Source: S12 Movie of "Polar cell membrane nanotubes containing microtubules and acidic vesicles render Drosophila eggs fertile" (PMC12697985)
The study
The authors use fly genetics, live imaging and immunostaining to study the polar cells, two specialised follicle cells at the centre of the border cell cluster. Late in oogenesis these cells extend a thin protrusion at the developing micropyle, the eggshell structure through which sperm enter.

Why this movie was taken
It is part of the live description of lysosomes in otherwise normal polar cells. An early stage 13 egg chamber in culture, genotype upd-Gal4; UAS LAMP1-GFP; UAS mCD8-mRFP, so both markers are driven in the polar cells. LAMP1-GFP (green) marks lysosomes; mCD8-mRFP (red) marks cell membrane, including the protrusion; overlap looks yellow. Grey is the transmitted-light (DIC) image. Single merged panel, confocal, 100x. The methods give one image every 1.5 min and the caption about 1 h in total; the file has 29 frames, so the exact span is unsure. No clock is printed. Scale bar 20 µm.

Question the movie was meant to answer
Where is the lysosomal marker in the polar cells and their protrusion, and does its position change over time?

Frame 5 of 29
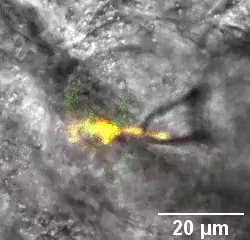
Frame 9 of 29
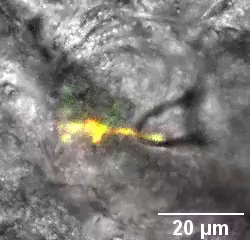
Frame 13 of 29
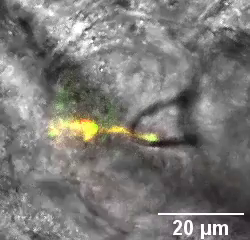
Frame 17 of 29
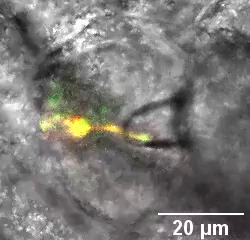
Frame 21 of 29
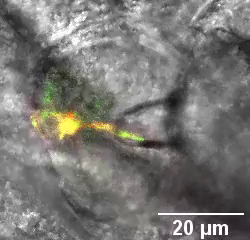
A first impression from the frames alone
The protrusion lengthens from its rear while its tip stays held in the channel. Seen: body, tip and far micropyle corner all move rearward, but by decreasing amounts, so the protrusion gains about 3 µm and the pocket lengthens without tip advance. The middle patch travels with the body while the distal patch travels with the channel, and the process tilts slightly. Inference: this resembles towed growth, in which an anchored tip and a withdrawing body draw out the process, rather than crawling at the tip. The pull could come from border cells, the regressing nurse-cell remnant or eggshell growth. It would give a mechanical way to make the thin process within the micropyle. Rotation in depth could contribute.

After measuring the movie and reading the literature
Polar-cell process lengthens backwards while its tip stays
In one early stage 13 fly egg chamber, the thin polar-cell process that shapes the sperm channel got about 3 µm longer because its cell body moved away from the oocyte while its tip kept its place in the forming eggshell pocket; what moves the body was not tested.

The mechanism in the finding, an external pull, could not be tested on these files: no cuts, membrane marks, 3D length or inhibition. What can be tested is which end moves.

Late in fly oogenesis the polar cells send a thin process into the forming micropyle, leaving the hole for sperm. The source paper plots its length and describes it as extending towards the oocyte.

In this recording the field drifts about 10 µm and turns 7-9 degrees, so image positions cannot answer. Length can: core to tip rises from 14.6 to 17.7 µm in one early stage 13 chamber (1 of 1), in both colours. With rigid motion removed using oocyte and pocket texture, the tip moves -0.01 ± 0.12 µm and the core 3.2 µm away from the oocyte. Upper-tissue and all-tissue references agree; a left-side reference gives a tip advance of about 1 µm and a core retreat of 2.25 µm. The tip stays 6.0-6.5 µm from the lower pocket corner. The middle patch travels roughly with the body and the distal patch with the tip, although the gap hardly grows between frames 10 and 20. Pocket lengthening is not established.

Two of four independent movies agree in being rear-dominated: S3, and S2, where the tip also advances 2.8 µm and the bodies change shape. S10 depends on the reference. S14, late stage 13, goes the other way, with gain at the tip side. There is no second early stage 13 chamber; S13 looks like the same recording. So the claim is kept to the chamber filmed, with fair support at stage 12, and not extended to polar cells in general.

Towing and shaft growth that moves the body back from a blocked tip would look alike. The paper weakens towing as a requirement: after germline zpg knockdown the cluster is parted from the micropyle, yet long directed protrusions form. A tilt in depth would need about 35 degrees at the start; unlikely, but no z data exclude it. The dimming of the process could be thinning or bleaching.

Retrograde extension is known in zebrafish olfactory axons and worm amphid dendrites. I found no report for polar cells in the searches made. What is left as new is the setting, a follicle-cell process in the micropyle. Cutting the process and measuring 3D length against eggshell landmarks would decide.

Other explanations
1) Stage drift or rotation only (<3%): rejected; length does not depend on either, and the body retreats 2.25-3.22 µm in all four tissue references.
2) Depth tilt at constant length (about 10%): cos(a) = 14.8/18.0 needs about 35 degrees, about 10 µm of depth, in early frames (arithmetic on). Against: body, process and pocket wall are visible together from frame 1 and nearby tissue stretches only about 5% in plane against 21% core-to-tip. No z data and no statement of z sampling in the passages read, so not excluded.
3) General tissue expansion (<10% as whole cause): 5% explains at most about 0.7 µm.
4) Microtubule or membrane addition in the shaft that moves the body back from a blocked tip (about 35%): same kinematics. The paper reports that tubulin is needed and that Rac depletion does not stop lengthening. Not separable from towing here.
5) Label redistribution: body and front measures and both colours agree, so length is fairly safe; where the stretch lies is less so, because the patches may be moving organelles. Red in the 1-9 µm segment falls about 35%: bleaching or thinning cannot be told apart, and apparent width does not fall (about 2 µm).
6) Tip crawling: not seen with the main references (tip -0.01 to +0.35 µm), though +1.03 with the left-side reference. The same measurement detects tip gain in S14, but that figure depends on threshold.

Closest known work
Nearest: PMC5561127 (opened in passages): zebrafish 'retrograde axon extension', cell bodies displaced passively away from axon tips attached to the brain surface. Same kinematics; differs in neuron versus follicle cell and in having ablation tests of force.
PMC6400498 (opened in passages): C. elegans amphid dendrites, tips anchored while cell bodies move; cites Heiman and Shaham 2009. Same kinematics; known anchors (DYF-7, DEX-1).
PMC12697985 (source, opened in passages): same cells; reports the lengthening, not which end moves.
PMC8460252 (abstract only): cells dragged by retained apical contacts in zebrafish; non-neuronal, but the cell is dragged rather than a process lengthened.
What is left as new: only the place, a microtubule-based follicle-cell process in the forming micropyle. Searches 28, 31 and 36 listed no paper reporting it; Margaritis 1984 was not read.

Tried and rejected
Raw displacements as evidence: bulk drift and 7-9 degree rotation give unequal motion by themselves. Pocket lengthening: not established. S13 as replicate: apparently the same recording. Thinning by stretch: width does not fall and dimming may be bleaching. Single-threshold length in S3/S10 drops out when the faint process falls below threshold. S10: oocyte-side reference tip +0.75, core -3.6; all tissue tip +3.7, core -0.5; left tissue tip +8.1, core +6.2, so not counted. A switch from rear-led to tip-led growth between early and late stage 13: dropped, as it compares one chamber with one. First multi-movie script returned no output and was rerun in parts.

